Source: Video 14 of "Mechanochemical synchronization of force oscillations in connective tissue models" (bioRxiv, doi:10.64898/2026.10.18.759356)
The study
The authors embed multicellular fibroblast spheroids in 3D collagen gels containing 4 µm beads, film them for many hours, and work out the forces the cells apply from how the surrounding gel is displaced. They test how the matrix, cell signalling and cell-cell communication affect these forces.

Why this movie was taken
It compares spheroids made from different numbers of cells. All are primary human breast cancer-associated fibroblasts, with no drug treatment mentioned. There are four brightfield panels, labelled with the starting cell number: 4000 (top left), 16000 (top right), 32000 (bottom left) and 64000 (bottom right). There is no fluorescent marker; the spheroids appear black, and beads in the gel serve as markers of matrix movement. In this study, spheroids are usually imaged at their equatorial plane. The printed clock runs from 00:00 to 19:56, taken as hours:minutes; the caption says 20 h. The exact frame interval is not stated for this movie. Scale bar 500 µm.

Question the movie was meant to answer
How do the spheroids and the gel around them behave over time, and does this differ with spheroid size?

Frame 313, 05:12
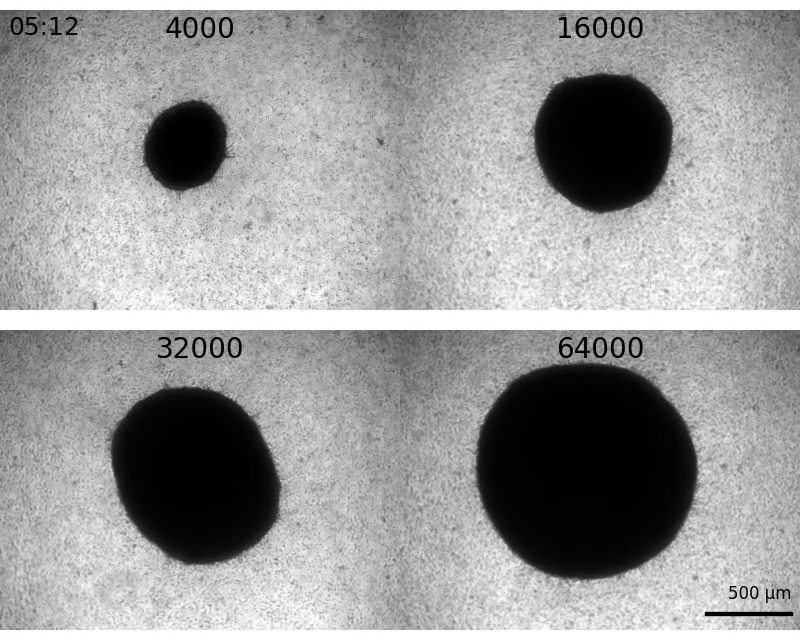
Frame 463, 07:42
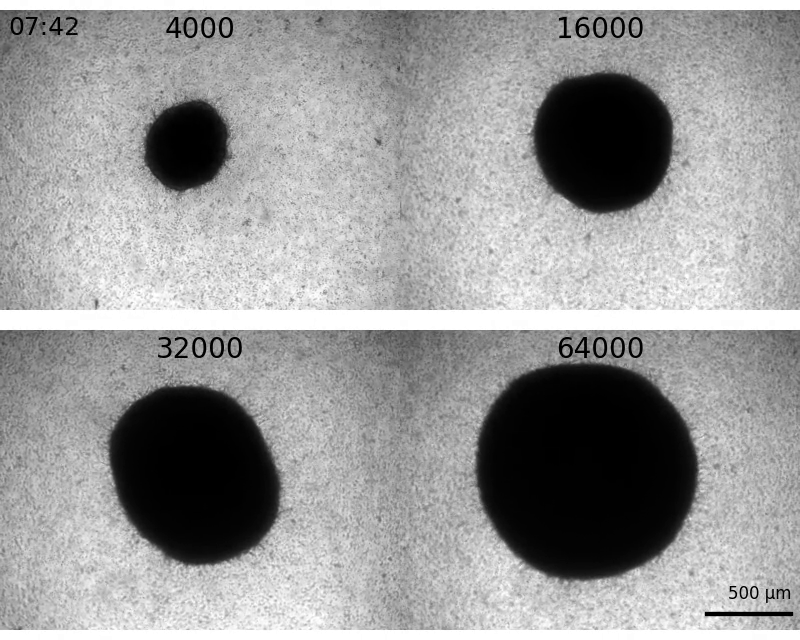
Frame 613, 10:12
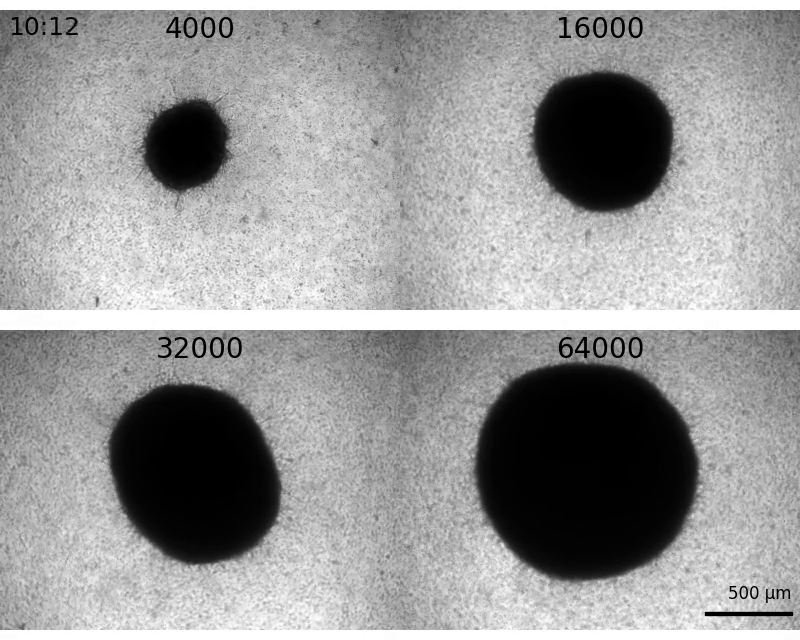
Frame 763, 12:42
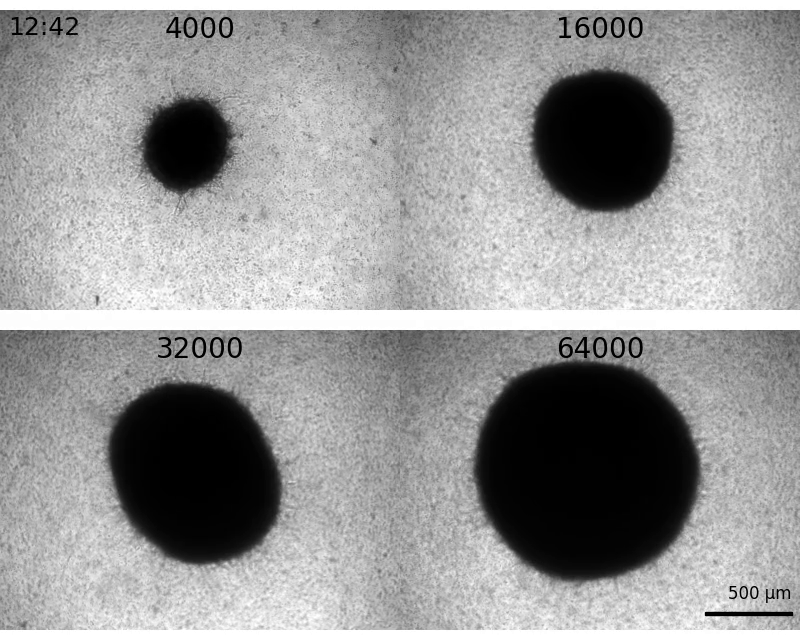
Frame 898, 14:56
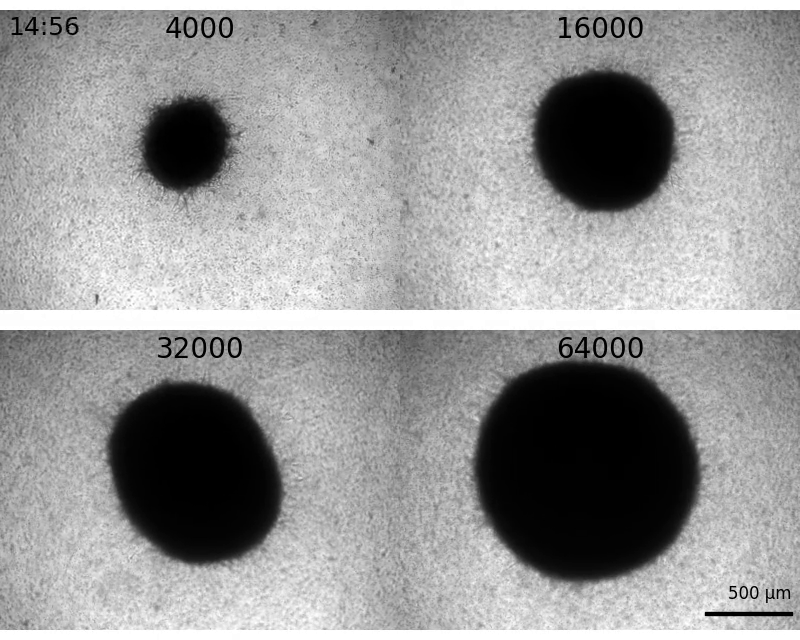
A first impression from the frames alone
Pulse rhythm quickens and weakens as the aggregate gets larger. Notes from bead tracking: about 20-30 min and up to 5 µm recoil at 4000 cells; 20 min and 1-1.5 µm at 16000; about 16 then 10-11 min and mostly below 1 µm at 32000; 11-13 min with no net reversal at 64000. A signal that must cross a larger tissue would be expected to give a slower rhythm, so the reverse order needs explaining. Inference: larger spheroids may host several firing regions or circulating waves, so any one site is pulled more often while the average partly cancels. The 64000-cell period is close to the 32000-cell lap time, and some of its sides lag others, so it may carry unresolved waves too. Alternatives are a stiffer load or different oxygen, nutrients or secreted factors in larger aggregates.

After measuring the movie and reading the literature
Bigger fibroblast balls pulse faster but more weakly
Larger balls of fibroblasts tug their surrounding gel more often and more weakly, as the authors already plot; our tracking of three such balls adds that in the first nine hours almost every part of the rim joined almost every tug, so the faster rhythm there is not several regions firing independently.

The tests that would settle the cause could not be run: the movies show one spheroid per size, and none changes coupling, oxygen or medium at fixed size. What follows describes four spheroids.

The observation is right, and the authors already report it. Gel beside each rim recoils outward between slow inward pulls. At 6-9.6 h the median interval is 24.1 min at 4000 cells, 20.7 at 16000, 12.2 at 32000 and 11.5 at 64000; the recoil falls from 6.3 to 0.8 µm. The last two sizes are not clearly separated in interval, and at 3-6 h the order is reversed within each neighbouring pair, 4000/16000 and 32000/64000. Known shifts were recovered equally in all panels. The authors' 1-min maps agree for the three larger sizes, but show the same spheroids. In coarse Video 15 the 2000-cell spheroid breaks the order.

The reader suggested that several firing regions or circulating waves make each site fire more often while the average cancels. For 2-9.2 h this is largely contradicted in the three larger spheroids. At least 22 of 24 rim sectors joined 17 of 17, 23 of 24 and 27 of 29 pulses, and a second separate early site appeared in only 2 of 70. Local and average intervals agree there. The reader is partly right at 64000: 5-12% of local peaks belong to no whole-spheroid pulse, opposite sides are poorly correlated at 6-8 h, and cancellation lowers the amplitude from 0.36 to 0.26 µm. Even so, local amplitude itself falls with size.

Circulating waves appear later. From about 10 h the 32000 spheroid is dominated by one rotating mode with a local interval of 10-12 min. Rigid wobble was not separated from deformation. The 16000 spheroid switches at about 18 h, which the paper describes. The 64000 spheroid has no dominant rotating mode.

The mechanism is open. Earlier triggering before force is rebuilt is my leading guess, at about 40%. Pulses after longer gaps are reliably larger only at 4000, mostly at 64000 and 32000, and not demonstrably at 16000. Start sites are least varied in the largest spheroid, which does not help the idea of a bigger trigger pool. Weaker coupling and oxygen or secreted factors remain open; a stiffer load is less likely, since contractile pressure falls with size.

The paper plots interval and amplitude against radius, shows kymographs and wave fits, and names both recovery and multiple waves. The addition here is small: a count against multiple waves in the early period, in three spheroids.

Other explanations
1. Several independent regions, or circulating waves, raise the count while the average cancels (the reader's view, and one of two suggestions in the paper). Against as cause of the early trend: 67 of 70 pulses engage nearly the whole rim, local and mean intervals match at the three larger sizes, and local amplitude falls too. For: at 64000 5-12% of local peaks are unmatched, opposite sides are barely correlated at 6-8 h (0.04), and cancellation lowers 0.36 to 0.26 µm. So phase lag and some cancellation are real at 64000. Later, circulation is real: at 32000 one rotating mode holds 67-74% of power from about 10 h to the end, and 16000 switches at about 18 h to about 8 min. As cause of the early trend about 10%.
2. Stiffer load: about 10%. Against: the authors' pressure rings at 5 h shrink from the 2000 to the 64000 spheroid, and the paper reports slightly higher frequency in lower-concentration gels. Local gel stiffness was not measured here.
3. Looser packing or weaker coupling: about 20%. For: gap-junction block raises frequency and lowers amplitude, and larger spheroids have slightly lower packing and slower waves. Not tested against size.
4. Oxygen, nutrients or secreted factors: about 20%, untested; the paper says starvation does not suppress pulse frequency.
5. Tracking or compression artefact: not supported.
The tests needed to separate 1-4 (several spheroids per size, fixed size with changed coupling, oxygen or medium) cannot be run on these movies.

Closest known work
Nearest: the source preprint itself (PMC13738475 is its PMC copy, seen; I opened it by DOI). Same trend, same spheroids, same two candidate reasons, and single-origin wave fits. Left as new: only the sector-by-pulse count over all pulses in three spheroids, and the one-way circulation at 32000, for which it shows no kymograph in the figures viewed. PMC12395394 (opened): theory of stretch-excitable tissue with active and refractory states giving pulses, circular and spiral waves; the passages read do not treat pulse rate against tissue size. PMC7452734 (opened): Hydra; the abstract says body size had no major effect when mounted, although a results passage says it changed contraction frequency, so the parallel is unclear. PMC10604593 (not opened, abstract start): review of circulating waves in engineered heart tissue; a resemblance to the late 32000 state only.

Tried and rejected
- Equal pulse counts per sector do not prove one-to-one firing; replaced by event-by-event matching with a shifted-time null.
- A general interval-amplitude rule: withdrawn as a supporting result for all sizes. At 32000 it vanishes (rho 0.01) with the lowest threshold and long gaps dropped; at 16000 it is never significant.
- Local periodogram peaks at 4000 (7.6-30 min) reflect sharp irregular pulses; peak intervals used.
- Video 15 sector synchrony is too noisy at about 12 µm/px.
- Late 16000 laps are poorly resolved at 2 min; Video 18 at 1 min used. Its one 18-19.5 h window splits power between whole-rim (0.46) and rotating (0.44) modes, as it includes the transition.
- First Video 1 run failed on a filter setting; repeated.
- The rotating component at 32000 does not fade out to 80 px (about 450 µm); rigid wobble was not separated from gel deformation.
- Lap time as source of the early rhythm: 32000 already pulses as a whole at about 12 min before circulation.

